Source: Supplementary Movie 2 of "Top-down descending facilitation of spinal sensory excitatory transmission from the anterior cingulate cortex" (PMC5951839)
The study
The authors ask whether the anterior cingulate cortex (ACC), a brain area involved in pain, influences sensory signalling in the spinal dorsal horn of rats and mice, using patch-clamp recording, calcium imaging, tracing and optogenetics.

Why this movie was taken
It belongs to the in vivo two-photon calcium imaging of lumbar (L4-5) dorsal horn neurons in anaesthetised adult mice, 25–70 µm deep. Neurons express the calcium sensor GCaMP6s (brighter when calcium rises) from an AAV with a synapsin promoter. Raw intensity is pseudo-coloured; no colour bar is shown, but blue appears to be low and red high. The hindpaw is brushed (innocuous touch). Left panel ("pre stimuli"): brushing in the basal condition. Right panel ("post stimuli"): brushing after electrical ACC stimulation (100 Hz, 100 µA, 300 ms), given about 2 min before the second brushing. The ACC electrode is contralateral to the imaged side. Imaging was at 3.5–5 s per frame; playback timing, brush onset and scale are not marked.

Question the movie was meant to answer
How does fluorescence in these neurons behave during brushing, and does it differ between the two panels?

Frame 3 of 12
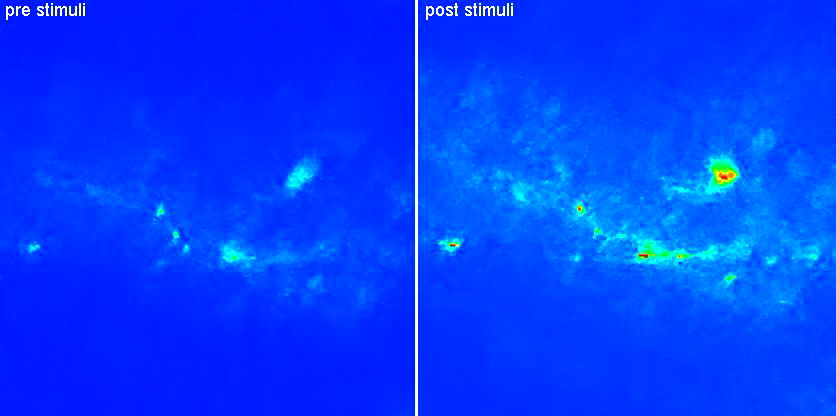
The neurons here lie in the superficial dorsal horn, the spinal cord's first relay for skin sensation. Brushing the paw excites low-threshold touch afferents, which reach these cells directly or through interneurons, while local inhibition normally limits how far touch spreads into pain-related circuits (PMC6635381). When a neuron depolarises and fires, calcium enters through voltage-gated channels and NMDA receptors, and GCaMP6s brightens. The sensor is slow and each frame takes seconds, so the signal reports summed activity rather than single spikes. The experiment asks whether brief ACC activation, acting through descending pathways, changes the cord's response to the same touch.

After ACC stimulation, one neuron's calcium has probably risen within the recording: its cell body is moderately lit in frame 1, is about 1.8 times brighter above its surroundings by frame 2 and holds that level in frame 3, while a probable dendrite appears beside it. The neurite band and neuropil do not rise with it, which favours activity in this cell. Its ragged outline and change of shape suggest tissue movement during scanning, so a focus shift may add to the step. Before stimulation the matching cell body stays weak. A second difference is present from frame 1: cell body, band, spots and neuropil are all roughly 1.5–2 times brighter after stimulation, which could mean broadly raised resting calcium or simply different imaging brightness. Brush onset is unmarked, so the rise cannot be assigned to touch.

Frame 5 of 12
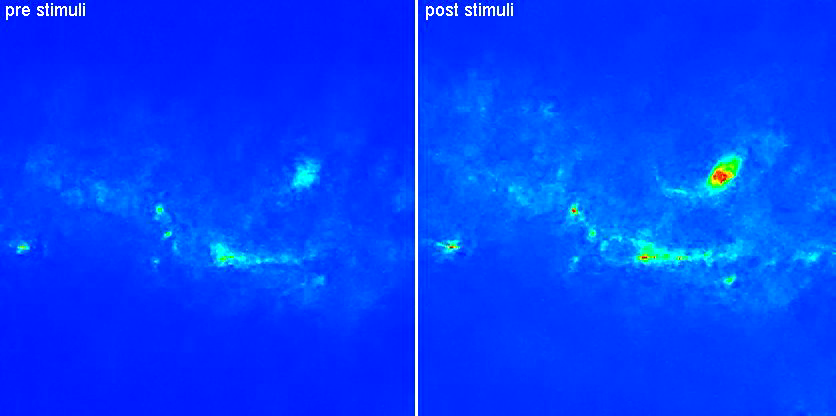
After ACC stimulation, the neuron's calcium probably climbs to its highest point and then begins to ease. Its cell body brightens by about a quarter from frame 3 to frame 4, when its core is most strongly lit, and is slightly dimmer again in frame 5. The thin process curving away from it, probably a dendrite, stays visible through both frames. If each movie frame is one scan, the peak comes 10.5–15 s after the first frame. A single brief burst would normally give its largest signal at once, so further firing or repeated input probably built up the calcium here. The band and neuropil do not rise with the cell, so a general gain change does not explain it. Movement also changes the cell's outline, from ragged to a smooth oval, so the exact size of the peak is uncertain.

Before stimulation, the matching cell body stays dim. The neurite band and small spots brighten slightly, no more than movement or focus could explain. A rise and peak are thus visible only after ACC stimulation, though with no brush mark it is not shown to be locked to touch.

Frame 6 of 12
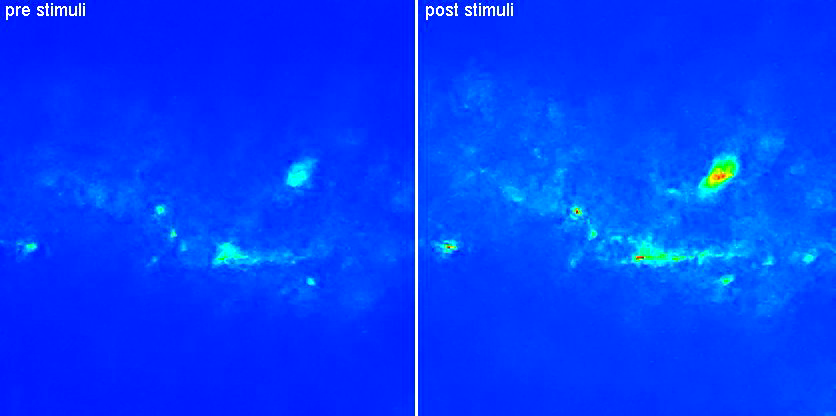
After ACC stimulation, the bright neuron's calcium continues to come down from its peak of two frames earlier. Its cell body loses about a tenth of its signal above the surroundings in 3.5–5 s, if each movie frame is one scan, and its strongly lit core shrinks. This is the falling side of a transient rather than a steady high level. GCaMP6s would probably have lost more had all firing stopped abruptly at the peak, so some input may be continuing, or this cell may clear its calcium slowly. In a companion recording of paw pinching, what appears to be the same cell also takes several frames to recover. The probable dendrite fades to a fragment, but so thin a process easily slips out of the focal plane as the cell shifts. The neurite band and nearby spots stay about as bright as before.

Before stimulation, the matching cell body hardly changes, while the isolated spot far from it dims slightly. There is no sign of a shared touch response. The neuron remains much brighter after ACC stimulation.

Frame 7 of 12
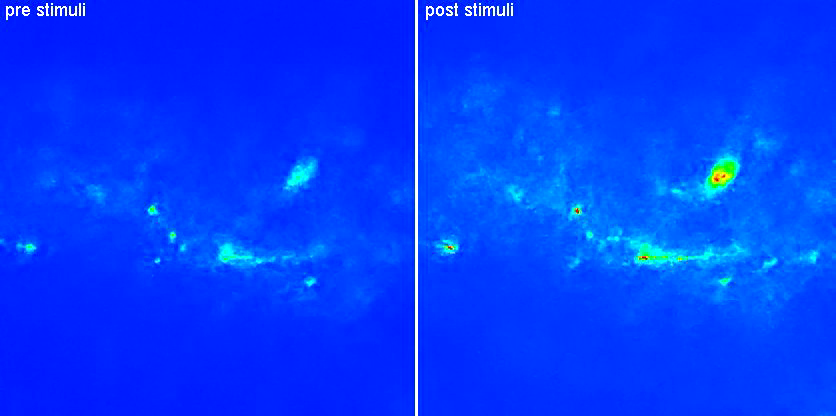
Neither condition shows a clear change in neuronal activity over this single frame step. After ACC stimulation, the bright neuron holds much the same calcium, at most slightly lower: its cell body looks a little rounder and its core about as bright as before. Compared with its peak three frames ago, however, it has now lost nearly half of its rise over 10.5–15 s, if each movie frame is one scan. A slow decline of this kind suggests input that is tapering off, or slow calcium clearance, rather than steady firing or a fixed high resting level. The brightest part again lies toward one end of the cell body, perhaps because cytoplasm, where GCaMP6s normally resides, is thicker there beside the nucleus.

Before stimulation, the matching cell body stays weak, while a few small spots, possibly neurites or varicosities, sharpen. Without a matching rise in the cell body, this is more likely a small focus shift than a touch response. The difference between conditions persists, but it still cannot be tied to the brush.

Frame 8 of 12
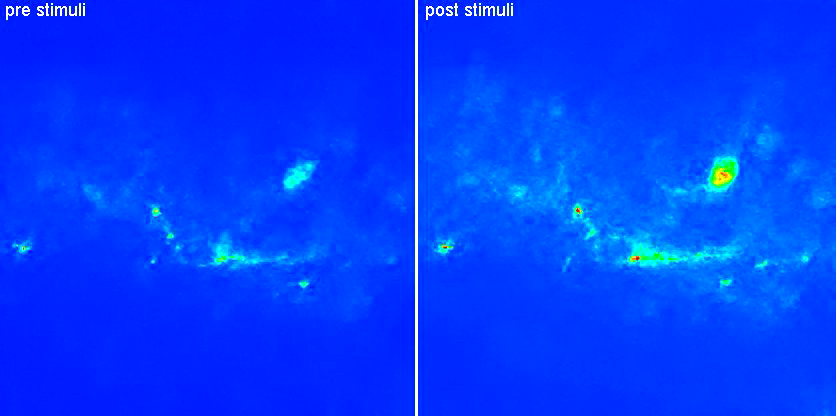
Neuronal activity again shows no clear change in either condition. After ACC stimulation, the bright neuron's calcium stays near its level of the previous frame, with a core at most slightly dimmer, still below its earlier peak but well above where it began. Its probable dendrite can again be followed almost to the cell body while the cell body itself does not brighten, which supports the earlier view that its fading came partly from slipping out of focus.

Many touch afferents fire mainly while the skin is moving, so a response lasting this long would probably need repeated strokes, activity that outlasts them within the cord, or slow calcium clearance. A raised resting calcium could underlie part of the brightness, but cannot by itself give the rise and partial decline seen so far.

Before stimulation, the matching cell body stays weak, with a slightly crisper outline but no convincing rise. The neurite band and spots shift only slightly in both conditions, as movement would cause.

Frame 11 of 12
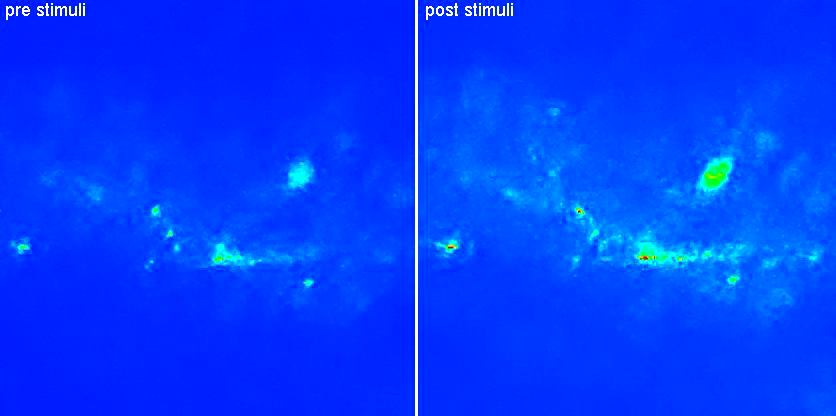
After ACC stimulation, the neuron's calcium continues its decline, frame by frame: the strongly lit core of its cell body has dropped to a moderate level over three movie frames, or 10.5–15 s if each is one scan. About three quarters of the rise to the peak has now been lost, and the cell is approaching its level in the first frame. The neurite band and most nearby spots have not dimmed in step, so a general loss of signal is unlikely. The cell body has shifted and become slightly narrower, and its probable dendrite has nearly vanished, so focus may explain part of the drop, though a fall spread over successive frames fits falling calcium better than one sudden shift.

Firing or synaptic input has probably weakened, letting pumps and exchangers clear calcium. The cell remains brighter than its match before stimulation, but much of that remaining gap was present in the first frame and is shared by the band, spots and neuropil.

Before stimulation, the matching cell body stays weak, with no comparable fall. Without a marked brush offset, the decline cannot be tied to the end of touch.

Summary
Neurons of the superficial dorsal horn receive touch signals from the paw directly or through interneurons, while local inhibition and descending pathways, including direct axons from the ACC (PMC4060852), can set how strongly they respond. Firing and synaptic input admit calcium, which GCaMP6s reports over seconds. Before ACC stimulation, one probable cell body stayed weakly lit throughout, and its slight drift, like that of the band and spots, is no more than movement or focus could explain. After stimulation, the matching cell body showed a transient: moderately lit in frame 1, about 1.8 times brighter above its surroundings by frame 2, highest in frame 4 at about 2.3 times its starting level, then slowly falling, with a pause at frames 7–8, until about three quarters of the rise was gone by frame 11. Frame 12 is little different. If each movie frame is one scan, the rise took 10.5–15 s and the fall to frame 11 24.5–35 s. The band and neuropil did not follow this course, so it probably reflects this cell's own firing and input. Separately, everything in the field was already about 1.5–2 times brighter after stimulation in frame 1.

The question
The movie answers this partly. During the brushing recording before ACC stimulation no clear response appears; in the one after it, the same cell body rises, peaks and declines. Frames 1, 4 and 11 show this best. This fits facilitation of touch signalling by the ACC. A fixed rise in resting calcium or a simple brightness difference cannot explain the transient, though either could explain the overall brighter field. The movie does not prove facilitation, because no brush onset is marked, so the rise, already under way by frame 2, could be spontaneous. Raw intensity, tissue movement during the rise and essentially one responding cell also limit the comparison. In the paper's companion pinch movie, apparently of the same field, this cell rests for three frames and then rises sharply both before and after ACC stimulation, with similar peaks. The cell can therefore respond without ACC stimulation, and its weak signal to brush beforehand is not a failure of the sensor.

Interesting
First, two differences are mixed here: a transient in one cell and a brighter field throughout. The pinch recordings have nearly equal resting brightness before and after ACC stimulation, so a general ACC effect on resting calcium is not a consistent finding. Confidence is high that both differences are present, low about the cause of the second. A calcium-insensitive red marker and no-brush trials would test it.

Second, the transient decays over many seconds, longer than one brief burst would usually give. The same cell also recovers slowly from pinch, losing half its rise in about three frames, so slow clearance or after-discharge in this neuron may contribute, as well as repeated strokes, NMDA receptor-driven depolarisation or reduced inhibition. Confidence is moderate that the decay is slow, low about why. Timed single strokes with local NMDA or GABA/glycine receptor blockers would separate these.

Third, only one cell body responded clearly, yet at least three other cell bodies in the field light up with pinch, both before and after ACC stimulation. Sparse expression alone therefore does not explain their silence during brushing. In other mice too, brush-responsive neurons are a minority at these depths and scarcer than pinch-responsive ones (PMC4123881). ACC influence might favour cells with existing touch input; confidence is low with one cell. Imaging many cells labelled by type, with sham stimulation and repeated trials, would show whether the effect is selective.

